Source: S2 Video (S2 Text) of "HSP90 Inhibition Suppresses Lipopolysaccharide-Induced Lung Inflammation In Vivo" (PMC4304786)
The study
The authors test ganetespib, a non-geldanamycin inhibitor of the chaperone HSP90, in a mouse model of lung inflammation induced by bacterial lipopolysaccharide. They also test whether the drug acts directly on neutrophils in culture.

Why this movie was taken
It is one condition of a live-imaging survival assay. Neutrophils purified from mouse bone marrow (femurs and tibias) were labelled with Cell Tracker Green (green), incubated with 16 nM ganetespib (in DMSO) for 15 min, then given 10 ng/mL G-CSF as survival factor and propidium iodide (red, stains non-viable cells). Companion movies show DMSO vehicle and SN-38, a positive control for neutrophil killing. Single panel, wide-field, 10x objective, 37°C, 10% CO2; the colours appear overlaid on a transmitted-light image (not stated in the paper). One image per hour, 25 frames; printed clock 1 to 25 hrs. Scale bar 100 µm.

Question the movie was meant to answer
How does the viability of neutrophils cultured with G-CSF and this concentration of ganetespib change, if at all, over about 24 h?

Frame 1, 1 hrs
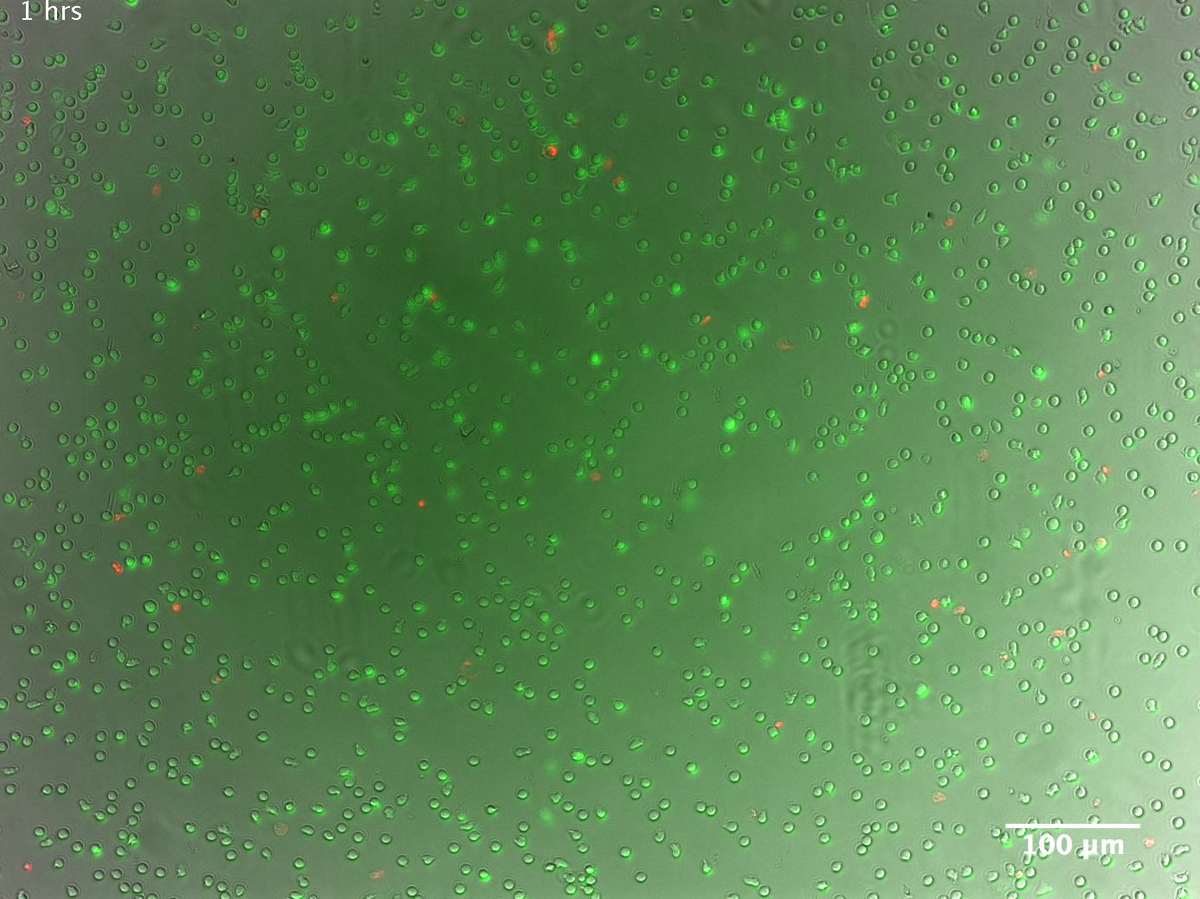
These are mature neutrophils purified from mouse bone marrow, cells built for a short life. In other work, they die by apoptosis within about a day unless a survival factor restrains the program. G-CSF does so through its receptor, JAK/STAT3 and PI3K-Akt signalling, which helps maintain short-lived anti-apoptotic proteins such as Mcl-1. HSP90 stabilises several kinases in such pathways, including Akt, so ganetespib could plausibly remove this protection; whether 16 nM does so is the question here. Cell Tracker Green is retained in the cytoplasm of intact cells, while propidium iodide reaches nucleic acids only once the plasma membrane fails. It therefore reports late death and misses early apoptosis, and with no phagocytes added, corpses should mostly stay in view.

At 1 h the population is overwhelmingly viable. Hundreds of dispersed neutrophils exclude propidium iodide, and only a few dozen objects, a few percent, take it up; these probably include cells damaged during isolation. Most cells are round with smooth, intact outlines, while some are elongated or irregular, suggesting polarising or crawling, though a still frame cannot prove movement. Cell Tracker brightness varies between cells, but uneven background makes it a poor measure of individual health. This is the baseline for later death.

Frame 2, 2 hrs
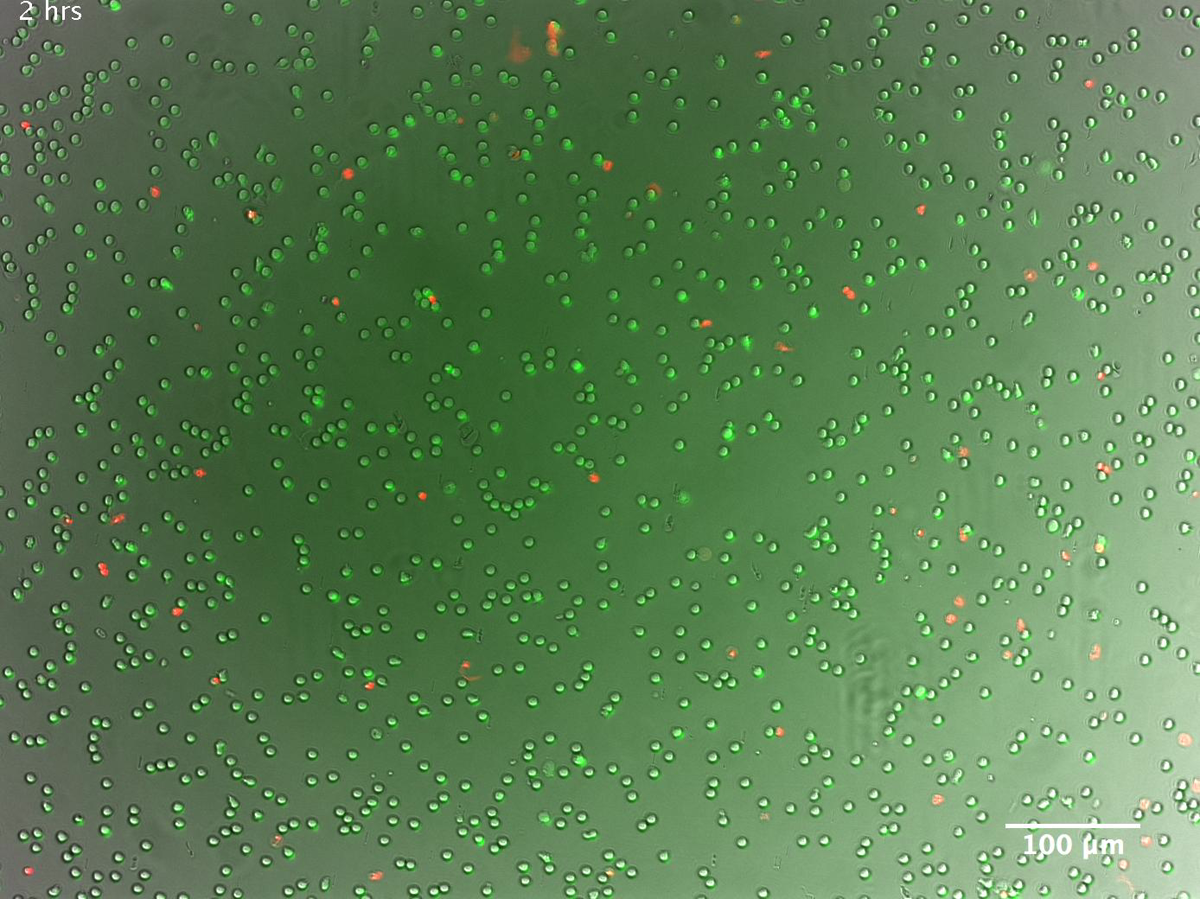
The neutrophils remain overwhelmingly viable after the second hour: close to a thousand still exclude propidium iodide and keep Cell Tracker in smooth, intact bodies, with no widespread blebbing or fragmentation. Propidium-positive cells rise from roughly 45 to about 60. Most are the same corpses, still in place, while over a dozen lie at sites that showed no signal an hour earlier; sharper focus also makes dead cells brighter and easier to detect, so not all of these are fresh deaths. There is thus no early wave of membrane failure, although apoptosis that has not yet breached the membrane would be missed.

The live cells have largely changed places while many corpses stayed put, so a shift of the whole field cannot explain it. Some probably crawled, but loosely attached cells could also have rolled or drifted, and hourly images cannot separate these. More cells now look round and fewer elongated, perhaps because activation from isolation is subsiding or adhesion is weak; the focus change exaggerates this. Rounding without propidium uptake is not evidence of death.

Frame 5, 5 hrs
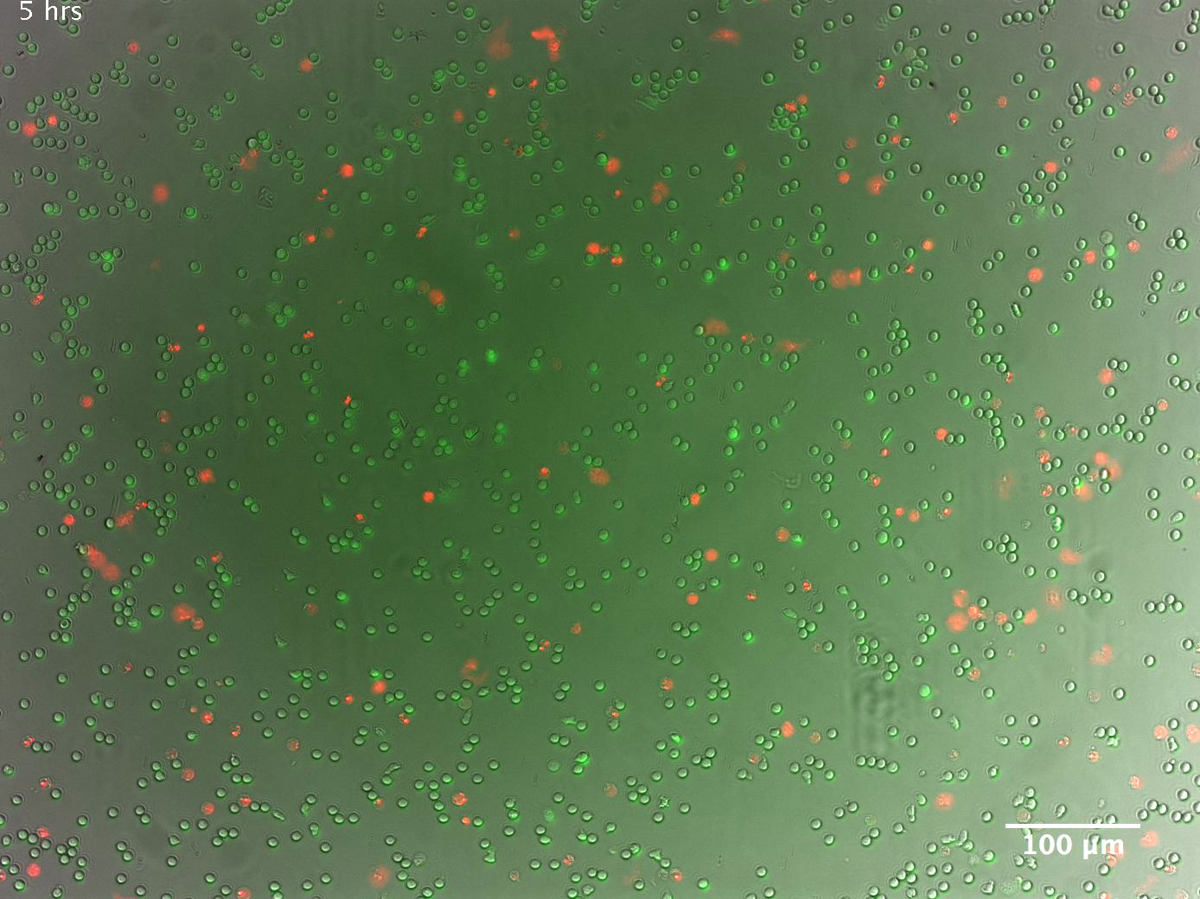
Death has begun to accumulate, though most neutrophils are still alive. Propidium-positive objects rise from about 60 at 2 h to roughly 100 at 4 h and 140 at 5 h, with little change by 3 h and nearly all of the rise after that. Many lie at new sites while older corpses persist, so these are fresh membrane failures, now about 40 an hour. The lag fits cells that entered apoptosis earlier and, with no phagocytes to clear them, are now undergoing secondary necrosis. Several new corpses hold small, bright or speckled propidium signal, suggesting condensed, fragmented nuclei, but caspase activity is not measured.

Several older corpses have gone from compact to broad and hazy, probably as their chromatin loosens and spreads; defocus may contribute, although sharp corpses lie nearby.

Hundreds of survivors, around 900, keep smooth outlines and exclude propidium, and more now sit in small groups, perhaps through weak adhesion. G-CSF protection has not collapsed. The companion vehicle movie shows the same lag and rise over these hours, from about 40 to 85-95 positives, so the timing is not specific to ganetespib, although fewer cells stain there.

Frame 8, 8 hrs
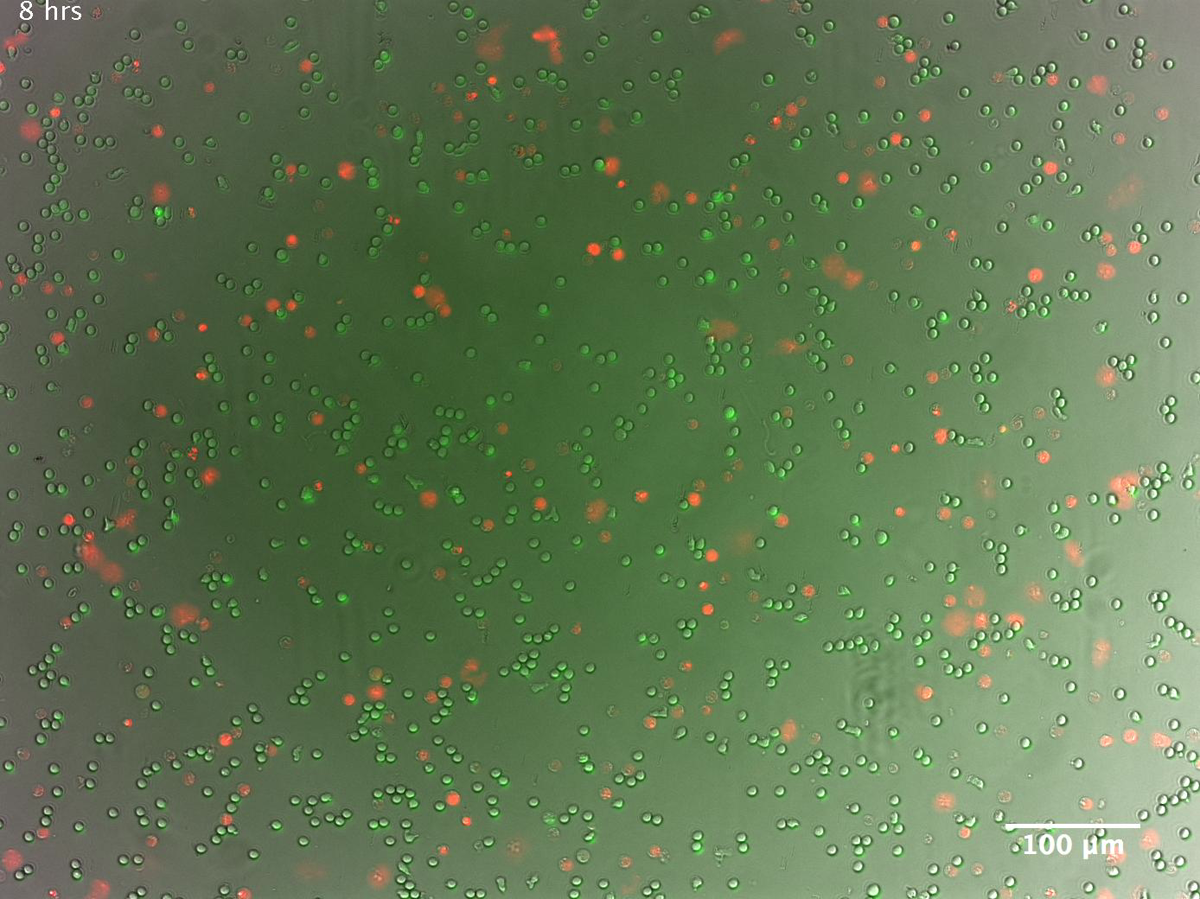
The early rise in neutrophil death is ending, without a sudden collapse. Propidium-positive objects climb from about 140 at 5 h to nearly 190 at 7 h, then level off by 8 h, when fresh membrane failures fall from around 40 to about 20 an hour. About 800 smooth, refractile survivors still exclude the dye. This fits a subset of cells already damaged or committed to apoptosis being used up, leaving a population that G-CSF signalling is probably protecting, though early apoptosis would be missed. The vehicle movie also levels off after 6-7 h, so this time course does not need the drug.

The corpses themselves are changing. Speckled nuclei, suggesting apoptotic fragmentation, still appear at new sites, but more dead cells are now pale, grainy ghosts with weak propidium signal and little Cell Tracker. Their membranes have probably leaked cytoplasm while nucleases and granule proteases degrade the chromatin. Some compact corpses have become broader and softer, including one near the field centre, which fits nuclear swelling and decondensation, while others stay sharp and bright. Because ghosts stain weakly, counting only bright propidium signals would increasingly underestimate cumulative death.

Survivors keep changing neighbours and forming pairs, short rows and small clusters, consistent with crawling or drift plus weak adhesion; death is not confined to these groups.

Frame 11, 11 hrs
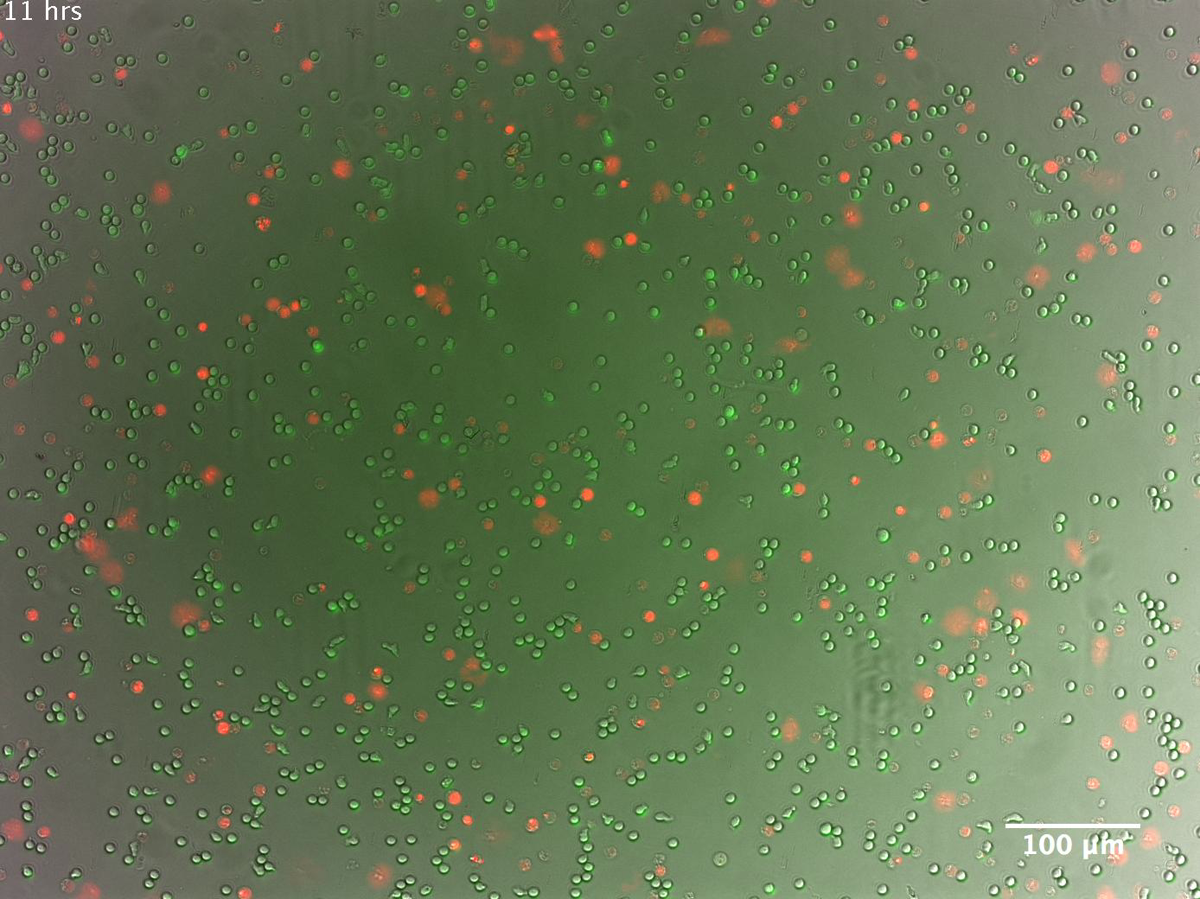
The neutrophils keep dying slowly, and most remain alive at 11 h. Fresh membrane failures appear at scattered sites, some with speckled, probably fragmented nuclei. Yet the number of bright propidium-positive cells rises little, because older corpses fade into pale ghosts as new ones appear. A level bright count therefore does not mean that death has stopped.

Two corpses show how fast a nucleus can loosen: one of a bright pair above the field centre and another toward the right each went from compact to broad and dim between 8 and 9 h. That fits chromatin decondensation after membrane rupture, though NET release cannot be excluded. Corpses are not all fixed: a large one near the right edge vanished by 9 h, more likely dislodged than digested, and the pair's compact member shifted between hours.

Hundreds of survivors still exclude propidium. Several are elongated or irregular while regrouping, which favours some active crawling and suggests that 16 nM ganetespib has not abolished cytoskeletal activity.

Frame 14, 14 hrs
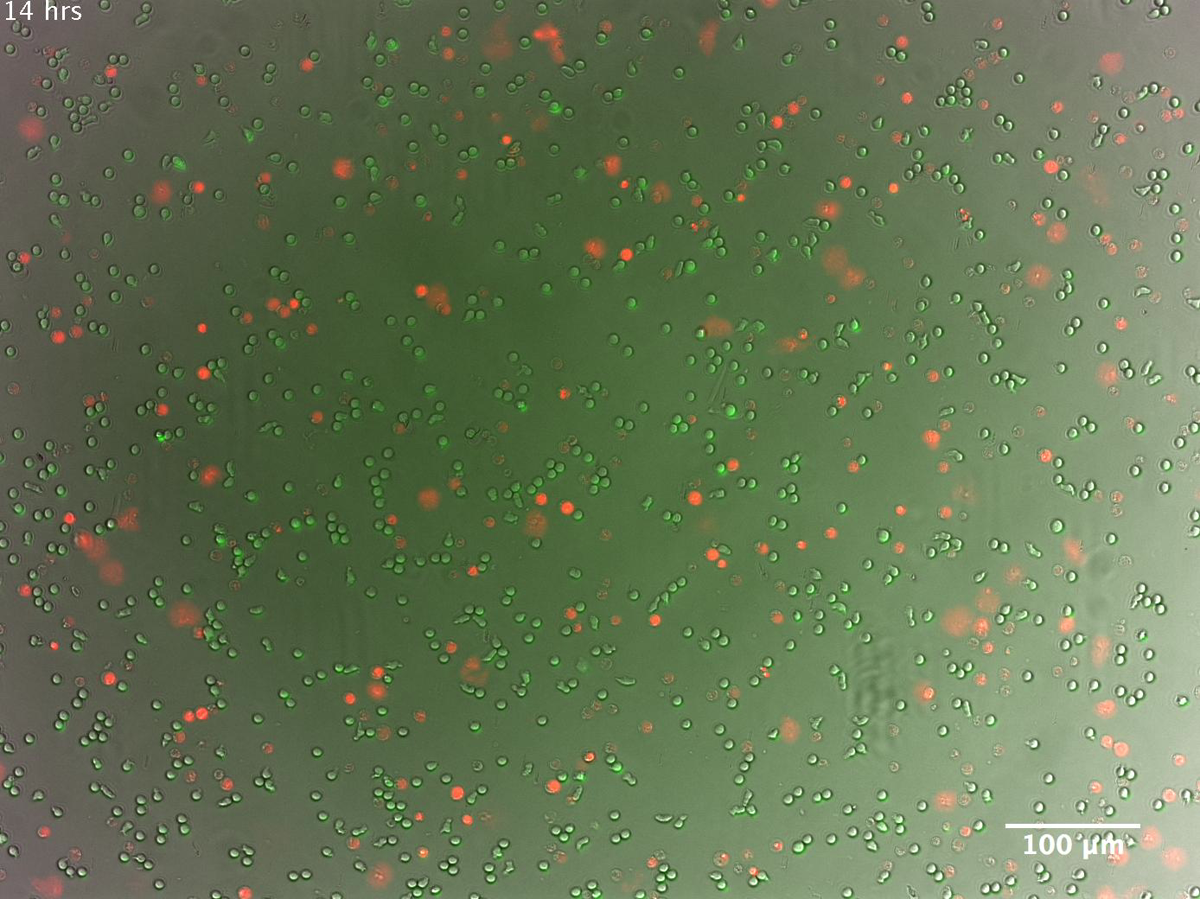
The neutrophils continue their slow attrition, and a clear majority remains alive at 14 h. Fresh propidium uptake appears at isolated sites, including one cell toward the upper left by 13 h, but the bright count stays roughly level as more corpses persist as pale, grainy ghosts. Apoptosis therefore still seems staggered from cell to cell, with G-CSF probably restraining it in most survivors.

The survivors look more active: more are elongated, tailed or irregular at 13 and 14 h, and their groups rearrange every hour. Some irregular outlines could be early apoptotic blebbing. However, several compact corpses shift by roughly a cell diameter or more in different directions, arguing against uniform drift and suggesting that crawling neighbours jostle them. Many broad, hazy corpses hardly move, perhaps because spread chromatin sticks to the dish. This strengthens the case for preserved motility at 16 nM ganetespib, though the drug's effect on survival still needs the vehicle comparison.

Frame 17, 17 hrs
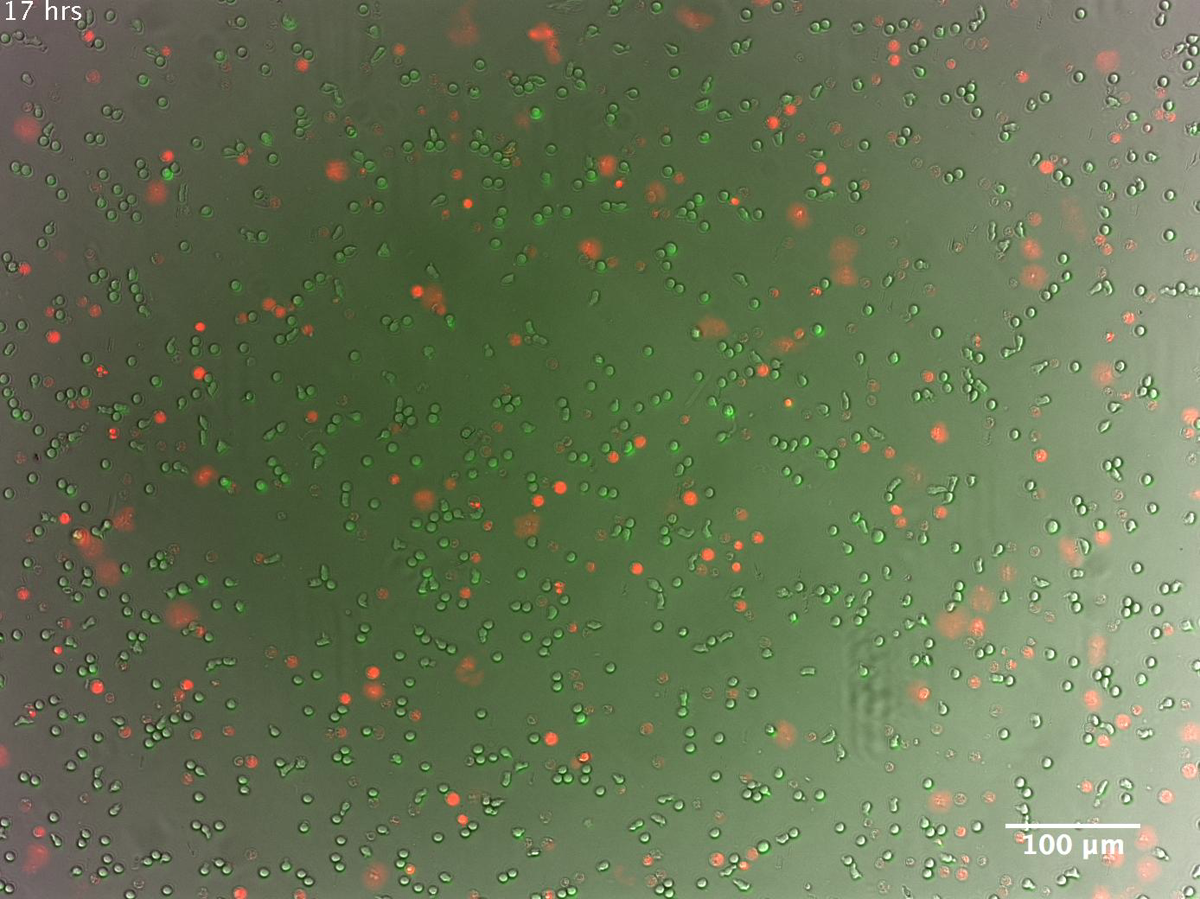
Slow, staggered death continues, and hundreds of smooth-edged neutrophils still exclude propidium iodide at 17 h, so G-CSF protection has not collapsed at 16 nM ganetespib. The dead now appear to follow different courses. Several small, speckled nuclei take up propidium at new sites by 15 h, but most have no equally bright counterpart nearby an hour or two later, while pale ghosts persist around them. Chromatin already cut during apoptosis probably degrades or leaks out quickly once the membrane fails. In contrast, many round, evenly bright corpses persist through all three hours, perhaps because their DNA is less fragmented. Hourly bright counts therefore miss some brief deaths.

Survivors remain elongated or tailed and keep regrouping, again suggesting crawling. One hazy corpse above and right of centre moved about two cell diameters while nearby corpses held position, so the earlier suggestion that spread chromatin anchors these corpses does not hold for all of them.

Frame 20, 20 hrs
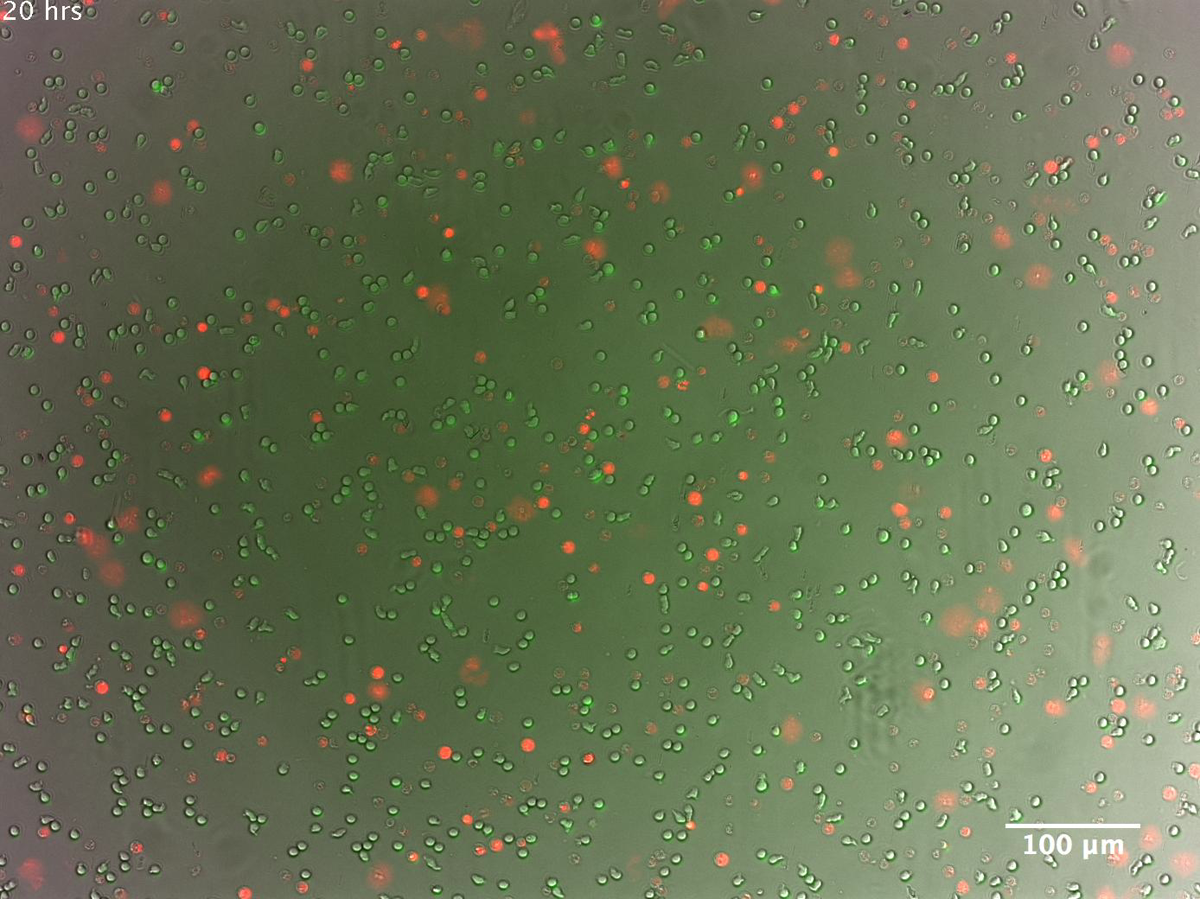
Neutrophil death remains slow and staggered, with no late collapse by 20 h. Hundreds of cells still exclude propidium iodide and clearly outnumber the corpses and ghosts, so whatever survival signalling G-CSF sustains has evidently not failed in most cells at 16 nM ganetespib. Fresh membrane failures include small, fragmented-looking nuclei just above the field centre by 20 h. Elsewhere, speckled nuclei that stain at 18 or 19 h mostly have no equally bright counterpart an hour later, again suggesting that DNA cut during apoptosis is soon lost.

Broad, hazy corpses toward the lower right keep much the same size and signal for three hours, so decondensed chromatin can persist without rapid digestion. In contrast, the broad corpse above and right of centre that had begun to move by 17 h travels nearly 50 µm further, about 30 µm of it between 18 and 19 h, while a hazy pair close by stays within a few micrometres. Such local displacement fits a corpse pushed or carried by crawling survivors, which still show elongated and tailed shapes and regroup hourly. Early apoptosis remains undetected, and a modest drug effect cannot be excluded without the vehicle movie.

